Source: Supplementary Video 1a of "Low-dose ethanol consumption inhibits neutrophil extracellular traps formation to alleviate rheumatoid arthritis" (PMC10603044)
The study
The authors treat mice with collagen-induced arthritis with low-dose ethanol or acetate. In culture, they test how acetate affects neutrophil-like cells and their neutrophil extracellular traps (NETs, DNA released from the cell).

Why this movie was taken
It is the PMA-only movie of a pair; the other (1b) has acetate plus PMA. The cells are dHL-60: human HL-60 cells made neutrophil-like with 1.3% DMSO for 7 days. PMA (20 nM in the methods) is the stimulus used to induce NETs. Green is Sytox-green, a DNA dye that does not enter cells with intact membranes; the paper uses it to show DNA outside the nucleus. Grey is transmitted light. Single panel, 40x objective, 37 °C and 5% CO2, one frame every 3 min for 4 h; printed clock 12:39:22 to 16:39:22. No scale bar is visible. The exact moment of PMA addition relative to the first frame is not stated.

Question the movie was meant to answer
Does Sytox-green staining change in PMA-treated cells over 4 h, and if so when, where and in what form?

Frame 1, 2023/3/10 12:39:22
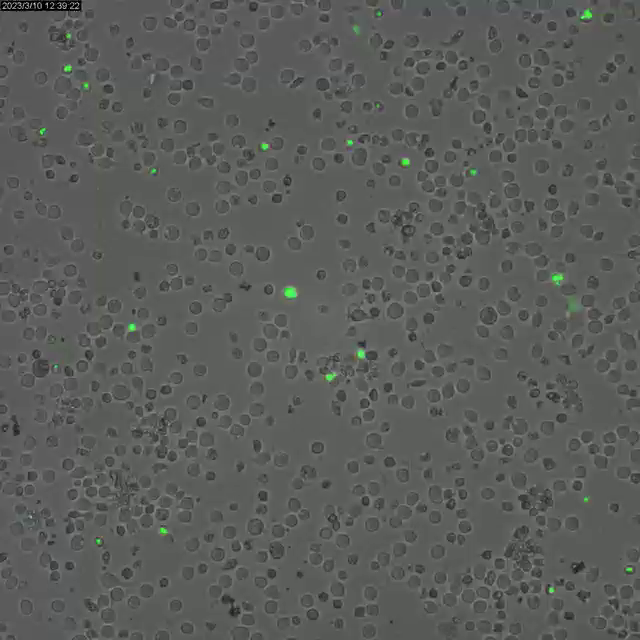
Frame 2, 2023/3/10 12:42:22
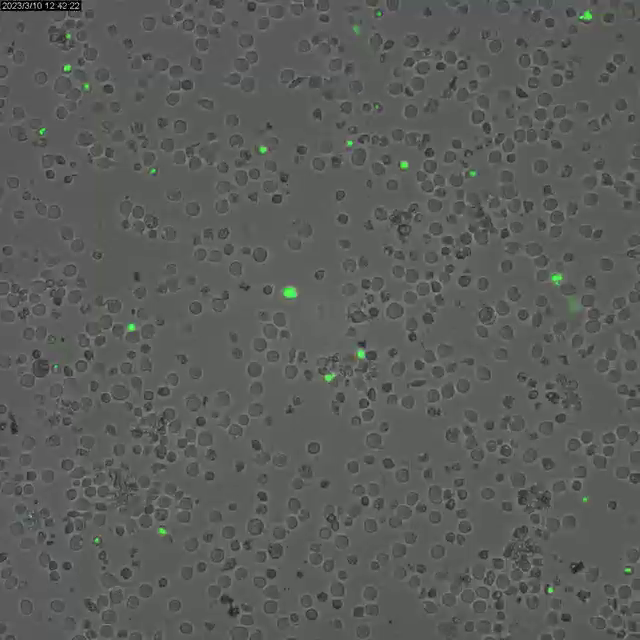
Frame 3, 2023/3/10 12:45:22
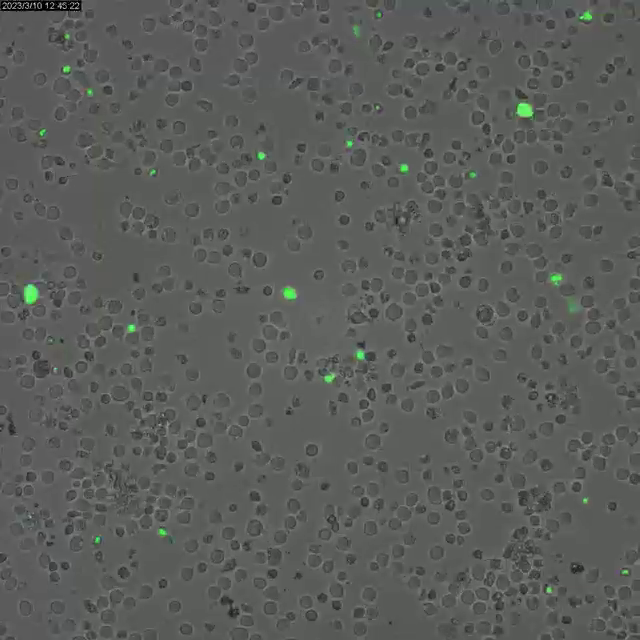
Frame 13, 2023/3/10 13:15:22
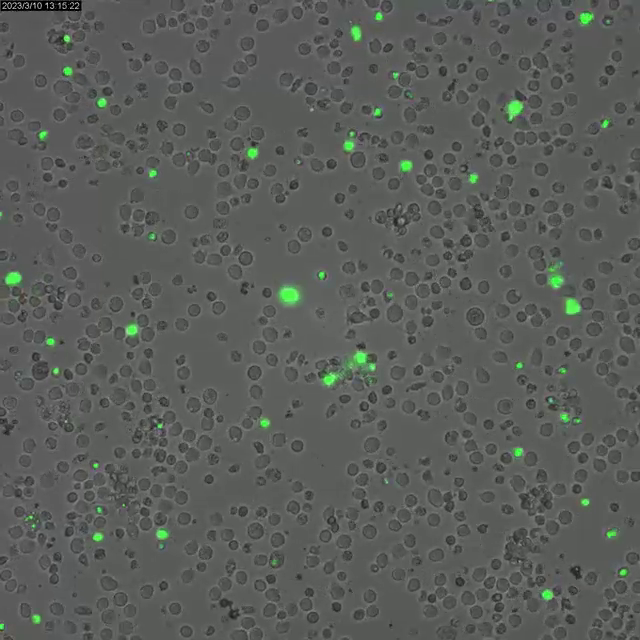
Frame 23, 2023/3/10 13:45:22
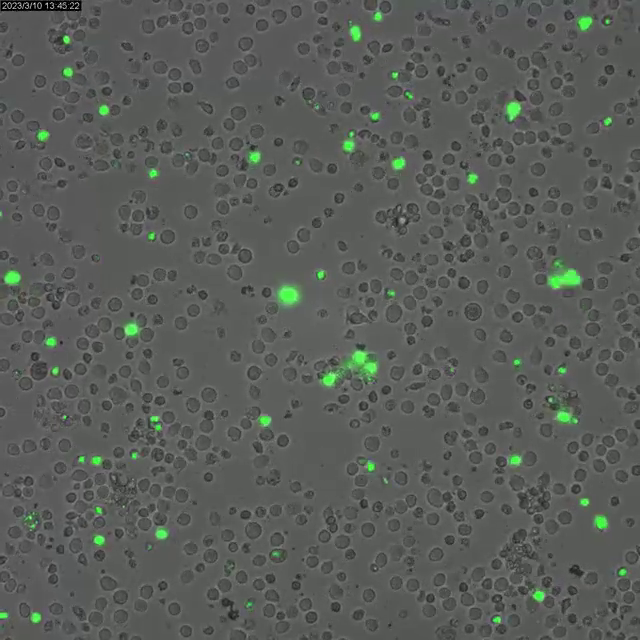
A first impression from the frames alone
A distinctive large granular cell is recognisable over an hour before rupture, and its DNA mass keeps widening long after dye entry. Seen: from the first frames this cell is larger and more coarsely mottled than its neighbours. It pales around frames 33-35, shows patchy Sytox at frame 37 and is mostly filled by frame 39. The mass then keeps widening until roughly frames 49-58, to about two neighbouring cell widths, with a fuzzy fringe. Established: in NETosis chromatin decondenses before the membrane fails, and polymer swelling can continue afterwards. Inference: slow widening after dye entry suggests chromatin swelling that continues outside or inside a failed envelope, rather than simple leakage into a condensed nucleus. The early appearance may mark a rare cell state prone to this death, such as a polyploid, well-differentiated, vacuolated or debris-filled cell. Glare from brightening stain is the main rival.

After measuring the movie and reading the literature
One large speckled cell dies, then looks wider
One unusually large, speckled neutrophil-like cell can be followed for about 96 minutes before DNA dye enters it, and its green mass then appears to widen by half, but the clipped, soft-edged signal cannot show whether the DNA truly expands or is simply brighter and out of focus.

The first reader followed one large granular cell right of centre and proposed that its DNA keeps swelling long after the membrane fails. The mechanism cannot be decided here: the green channel clips from frames 39-40, and there is one focal plane and no permeable DNA dye.

What is seen is sound, for one cell. It is readable from about frame 5, is 18 px across and is the largest of 831 detections at frame 13. Its dark rim and mottling persist to frame 32, it pales at 33-36, takes patchy Sytox at 37 and is mostly filled by 39. The green disc widens from about 16 to 25-27 px and levels off near frames 47-49, earlier than the first reader's frame 58.

Does the DNA expand? Several results favour optics. In 35 other bodies, unclipped stretches brighten 1.64-fold with only 1.04-fold widening, although 12 widen by more than 10%. A body already green in frame 1 widens from 11 to 23 px and then narrows to 16. A fixed disc with rising gain reproduces 25 px, and two neighbours are not pushed. Other results go against optics alone. The target outgrows 61 of 63 bodies in half-peak width, and its edge softens from 2.8 to 4.4 px, whereas simple glare would sharpen that edge. A growing disc fits better than a fixed one, though it also reports growth in the already-dead body. So either the mass rises out of focus as it brightens, or a real DNA fringe spreads. The common time course of 53 bodies shows ordinary timing and does not separate these. I put mainly optical at 55% and appreciable expansion at 45%.

Does the early look predict this death? The count opposes it. Of six large mottled cells, judged by eye and not blind, four stay dye-free, one dies small and only this one gives a big mass. A smooth large cell also turns mottled before wide staining. In the acetate movie the one large mottled object examined stays dye-free. A larger DNA content would explain a larger mass, but was not measured.

The source paper states only that NETs form within four hours; Fig. 6 and the supplements examined show nothing on this cell or its width. Chromatin swelling and rupture is established in human neutrophils, and HL-60-derived cells have been staged.

Verdict: a real, well-described single-cell death of a known kind; swelling after dye entry untested, predictive look not supported. Unsaturated z-stacks with a permeable DNA dye would decide.

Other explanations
A. Chromatin swelling after dye entry (first reader). For: points a-c above; swelling is established in NETosis. Against: reversal in an already-dead body, unmoved neighbours, no unclipped width. About 45% as an appreciable part, not shown.
B. Brightening through a clipped display with constant blur, alone. For: clipping, simulated diameter. Against: edge softens rather than sharpens. About 10% as the sole cause.
C. Brightening plus the body lifting out of focus. For: the mass drifts about 20 px in frames 45-81 past fixed neighbours; soft edge; same softening and later reversal in the dead body. Against: no z data; the field-wide edge test for older bodies failed to give values at two of three times, so a target-specific focus change is inferred. About 50% as a major part.
D. Early look marks a cell state prone to swollen death. For: this one cell. Against: of six large single cells (radius >=7.5 px, texture >=7, judged by eye and not blind) four stay Sytox-negative to frame 81, one dies small, one (the target) gives a big mass; a smooth large cell also turned mottled before wide staining. About 7%.
E. Larger DNA content giving a brighter, wider mass. Fits size; DNA was not measured. About 50% as a reason the mass is large.

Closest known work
PMC6138659 (opened in part) is nearest: PMA-treated human neutrophils; chromatin decondenses, fills the cell, the cell rounds, the membrane ruptures at about 116 min and the NET is released. Same: a rounded cell failing near 108 min on this movie's clock; swelling as the proposed force. Different: primary cells, 100 nM PMA, chromatin dye before rupture, confocal.
PMC13012954 (opened in part): DNA-dye staging of PMA-treated HL-60-derived cells (spread, disintegrated nucleus, NETosis, dead); notes 2D limits on NET area. Different: hourly frames, Annexin V, classifier.
PMC10418979, PMC5423591: abstract openings only. PMC7132277: attempted, not in the open collection.
Left as new: one large mottled dHL-60 cell traced through failure at 3-min steps; no new mechanism.

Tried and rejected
Watershed segmentation missed the target; replaced by a ring detector. Reading transmitted light under the green fails: codec/clipping artefacts. Disc-plus-blur fitting does not discriminate. Field-wide stain or focus drift alone: bodies positive by frame 36 changed 1.06x in median area from frame 38 to 60, quartile range not tight (0.88-1.65). Field-wide edge width in old bodies gave no values at two of three times. Only 11 young bodies were usable for edge comparison. Wrong coordinate in a check, rerun in a check. An earlier draft of this report called the widening mainly an imaging effect at 75%; a check weakened that.

